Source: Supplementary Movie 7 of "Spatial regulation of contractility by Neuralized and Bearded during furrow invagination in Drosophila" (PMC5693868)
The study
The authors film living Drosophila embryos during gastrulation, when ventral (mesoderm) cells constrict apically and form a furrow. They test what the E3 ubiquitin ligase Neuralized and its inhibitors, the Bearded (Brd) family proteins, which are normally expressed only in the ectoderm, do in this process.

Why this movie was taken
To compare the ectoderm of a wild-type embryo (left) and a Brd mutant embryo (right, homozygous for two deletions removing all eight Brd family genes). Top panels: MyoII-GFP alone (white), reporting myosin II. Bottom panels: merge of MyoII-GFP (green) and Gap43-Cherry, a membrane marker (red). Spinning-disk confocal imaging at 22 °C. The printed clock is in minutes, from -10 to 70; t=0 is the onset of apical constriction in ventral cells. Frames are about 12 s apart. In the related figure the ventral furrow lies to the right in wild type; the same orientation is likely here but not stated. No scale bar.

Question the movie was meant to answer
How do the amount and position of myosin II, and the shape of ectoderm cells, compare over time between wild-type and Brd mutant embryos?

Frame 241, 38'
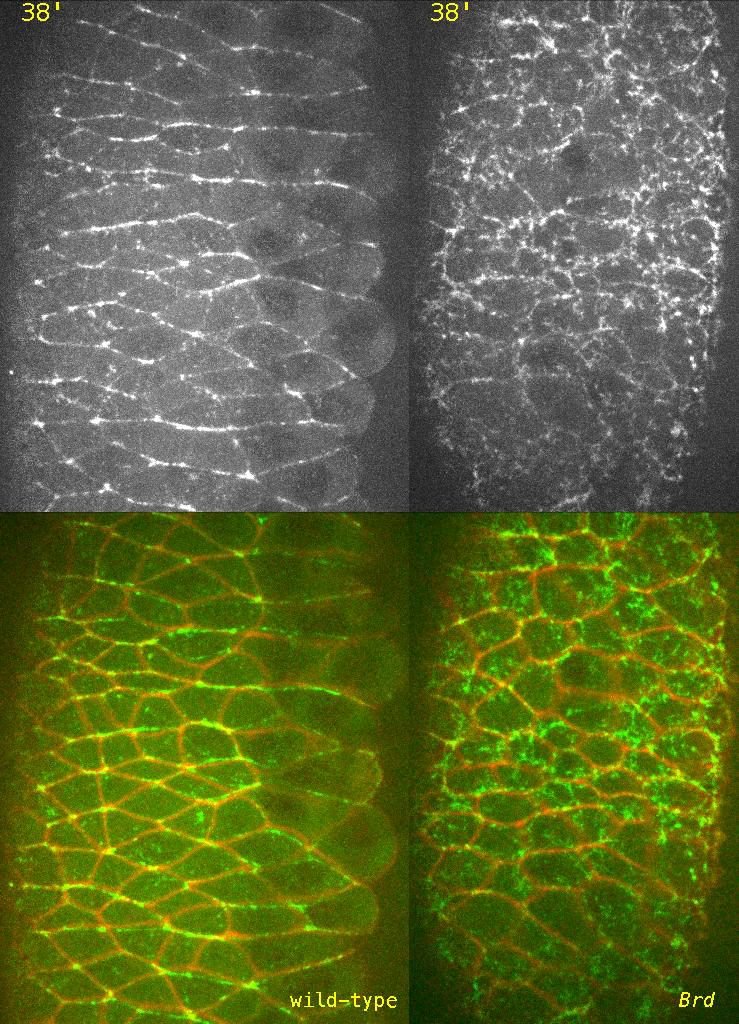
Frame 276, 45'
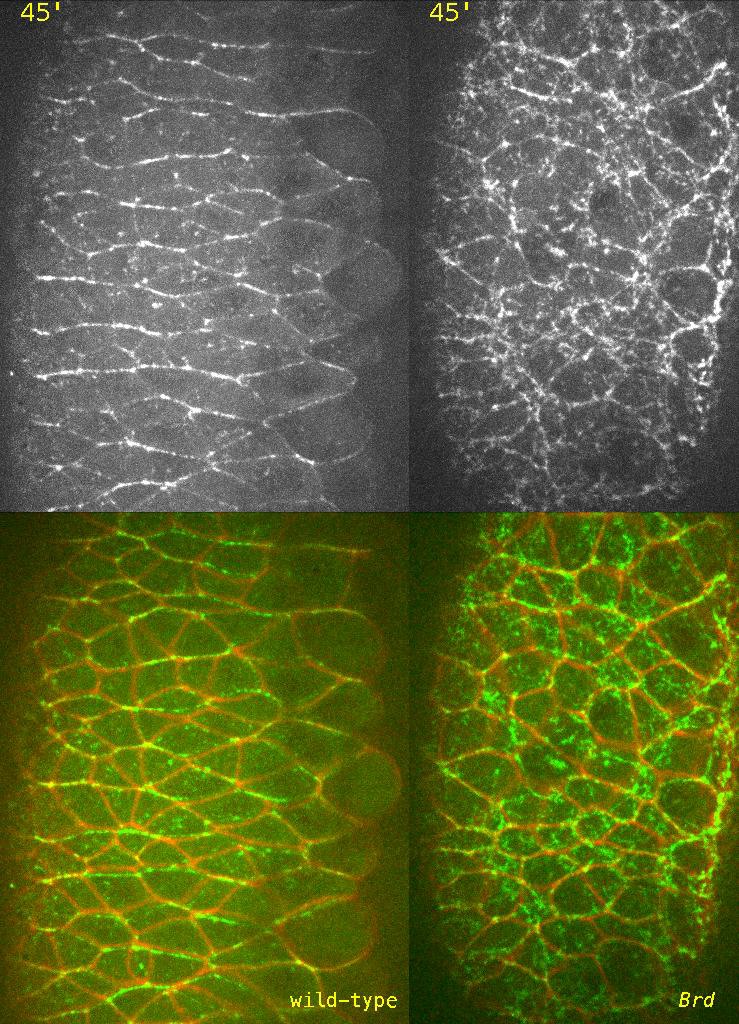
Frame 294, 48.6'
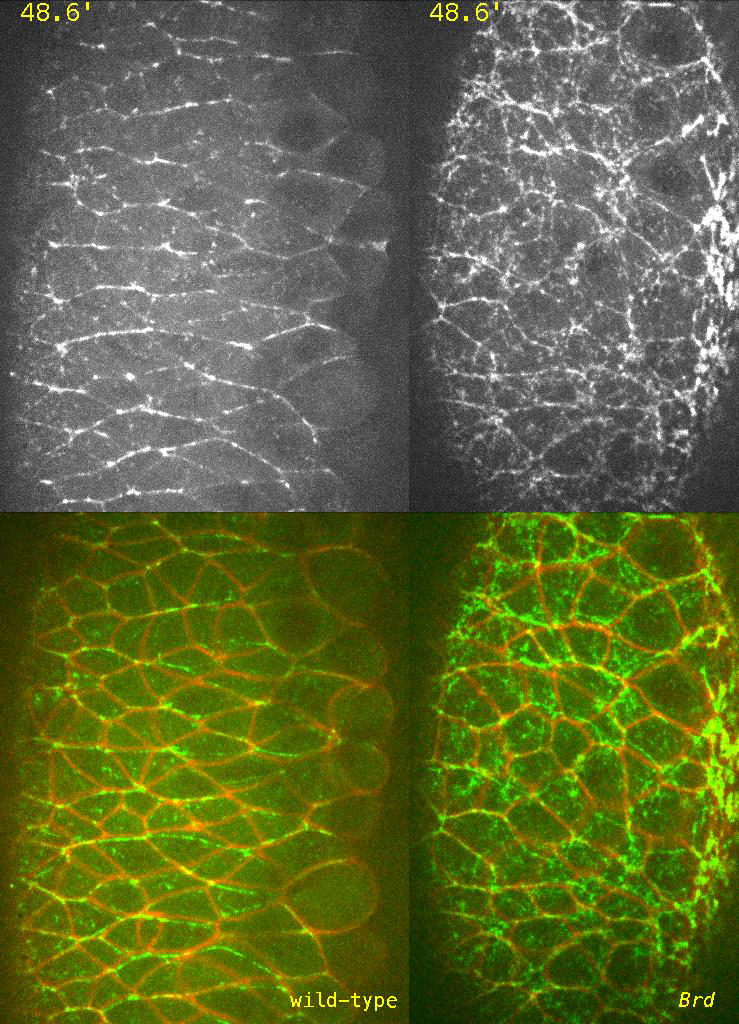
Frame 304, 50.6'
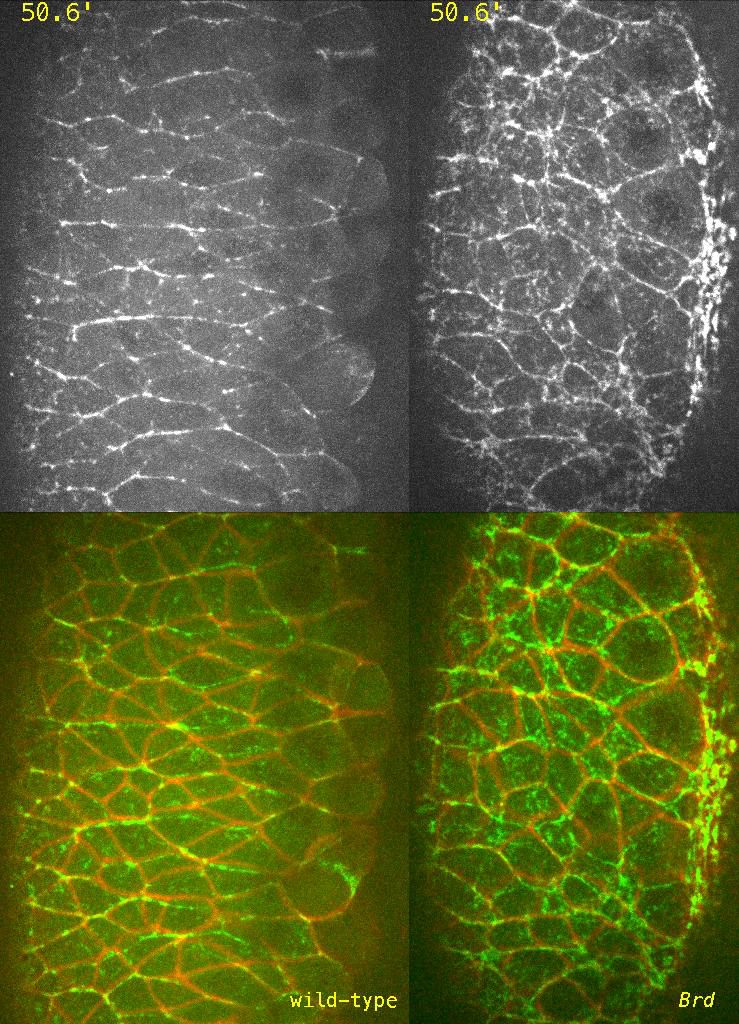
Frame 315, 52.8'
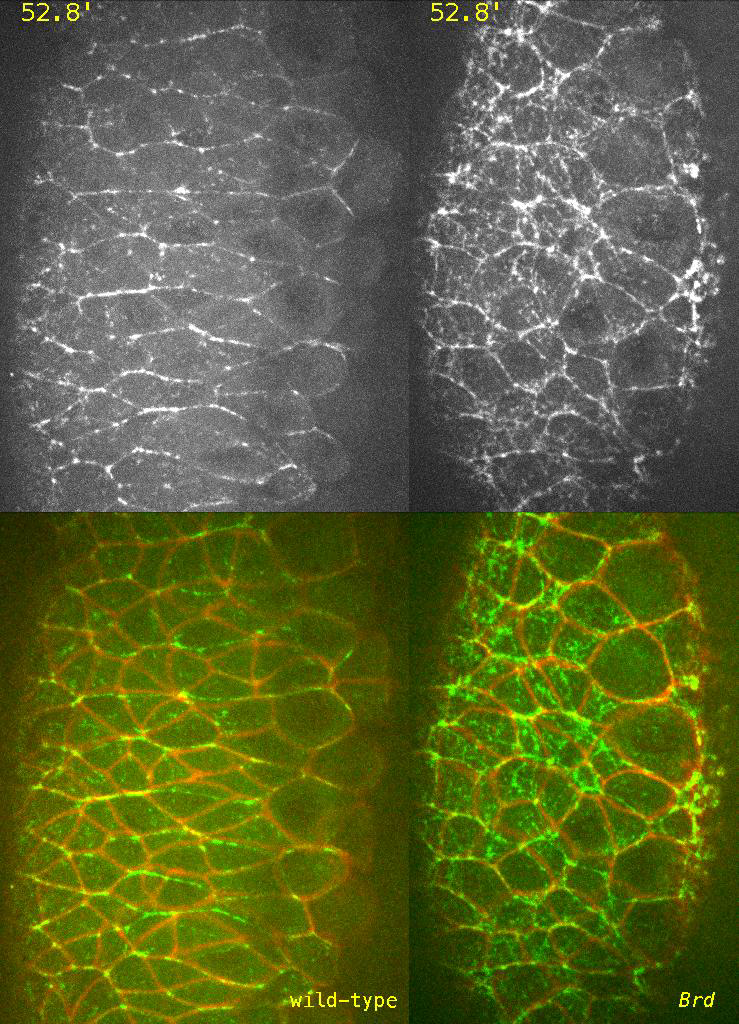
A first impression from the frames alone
Marginal cells enlarge and lose medial myosin while their nuclei still look intact, well before they divide. Frames: several large mutant ventral cells are already big and myosin-poor from about 48 to 52 minutes, yet still have a dark, MyoII-GFP-excluding centre. That centre fades to uniform haze by about 54 to 56 minutes, and division lines follow from about 57.8. Wild-type marginal cells similarly swell from about 29 to 38 minutes with dark centres, but the first division is near 48. Established: cytoplasmic proteins kept out of the nucleus enter its space at nuclear envelope breakdown. Inference: the dark centre is the nucleus, so enlargement and myosin loss begin in interphase. My notes put them down to mitotic rounding, which would then explain only the last stage. Low contractility may instead be a property of these cells, or stronger neighbours may stretch them.

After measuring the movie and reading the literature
Midline cells often swell before their nuclei open
In five of seven tracked cells beside the ventral midline of two fly embryos the cell grew while its nucleus was still closed, and where the start could be timed it came about four to five minutes before the nucleus opened, which fits the published timing of normal entry into division; the loss of myosin is less well explained.

At the ventral edge of the ectoderm, in both embryos, lie unusually large cells that divide early. The first reader saw that they are big and poor in medial myosin while a dark nucleus is still visible, and took this as interphase behaviour distinct from mitotic rounding.

What cannot be tested here comes first. There is no identity marker, no cell-cycle marker, no perturbation, and one embryo per genotype.

I tracked four mutant and three wild-type marginal cells. Five of seven grew before MyoII-GFP entered the nuclear space. Growth onset could be timed against a proper baseline in two: one mutant cell, 4.8 minutes before nuclear opening, and one wild-type cell, 4.0 minutes. A third agrees but has almost no baseline. A fourth was cut by the image edge, so I withdraw its onset. A fifth was already growing when first measurable and stopped early. The remaining two did not grow beforehand: a wild-type cell only became rounder, and a late mutant cell stayed at full size for about 12 minutes before its nucleus opened near 65 minutes. A non-dividing neighbour held constant size and image sharpness was steady, so the growth is not a zoom effect.

The published wild-type timetable for this division cycle puts area increase about 4.5 minutes before envelope breakdown, and says mesectoderm cells have larger apices to begin with. That explains the late growth and the large starting size. A closed nucleus does not prove interphase, since prophase also has one.

Myosin fits less well. In the two mutant cells with a baseline, medial myosin was falling 11 to 12 minutes before nuclear opening, earlier than the published 5.5 minutes. But a non-dividing neighbour was equally low, interior cells overlap, and the paper's own mean curve for mutant ventral ectoderm falls shortly before 50 minutes. Wild-type cells had no measurable medial meshwork to lose. So low myosin here may be a property of the margin, or partly an imaging effect; the cause is open.

The source paper does not report this. Figures 5 to 7 and Supplementary Figure 8 do not separate marginal cells or align anything to division, and the single-cell traces end by about 35 minutes. Movie 8 shows similar large cells, but its timing is too coarse.

The enlargement is best filed as known mitotic-entry behaviour of large midline cells. The early myosin-poor state, seen in two mutant cells, is the only remainder.

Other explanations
(a) Large size and low contractility as a property of marginal cells, independent of mitosis: about 0.5 for starting size and early low myosin (E and W1 large 7-12 min before NEBD; C and E myosin-poor early; F low without dividing); about 0.12 for the late expansion (C and W3 onsets fit NEBD; F and D did not expand).

(b) Passive stretch by stronger mutant neighbours: about 0.2 as a contributor. Against: large marginal cells also in wild type; F and D not stretched at that time. Untested, no ablation.

(c) Optical section or tissue-wide change: about 0.1 for area, about 0.35 for part of the myosin fall. Sections are 2 um apart, the surface is curved, C lies beside the bright mesoderm strip, and the source's Fig. 6c shows mean MyoII in Brd ventral ectoderm falling in the last minutes before 50'. Against: interior index did not fall with E at 52-53'.

(d) Dark centre not a nucleus: below 0.05. One per cell, round; lost within about 1 min in W2, W3 and A; division followed in A-C, W1 and W2.

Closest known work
Nearest, opened: PMC11165716, wild-type cycle-14 divisions including mesectoderm. Apicomedial myosin falls from -13 min, area rises from -12 min, NEBD -7.5 min; mesectoderm apices larger, same time course. Same: order, area lead time (4.5 min; here -4.8 and -4.0 in 2 cells), likely cell type. Differs: no Brd mutant; myosin lead is 5.5 min there versus about 11-12 min in C and E here. What is left as new is only that early myosin-poor state in two mutant cells.

PMC12951602 (opened): mesectoderm cells meet at the midline, divide once, then form a myosin boundary; concerns later events.

PMC6302072 (listed; not opened): division orientation at boundaries.

Ko et al. 2020 on constriction reversal at mitotic entry: memory only; searched for, not found, not used as evidence.

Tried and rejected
Withdrawn from my first version: 'growth begins about 4 min before NEBD in all three' mutant cells. A is cut by the image edge until frame 291, and B has almost no baseline. Also withdrawn: A's myosin fall and the fold-growth comparison between genotypes, which used A's clipped values.

Discarded: B before about 47' (contour held two cells); the first E contours after about 59' (replaced by hand-centred ones, some frames still leaking); W2 before about 40' (printed label); D contour first meant for another cell, kept as a small non-dividing control; whole-field watershed areas (oversegmented). Medial knees have wide intervals (C -6.4 to -2.2) and, in C, mark the end of the fall, not its start. W1's NEBD fit is broad, so it was read by eye; W3's rests on a small step.

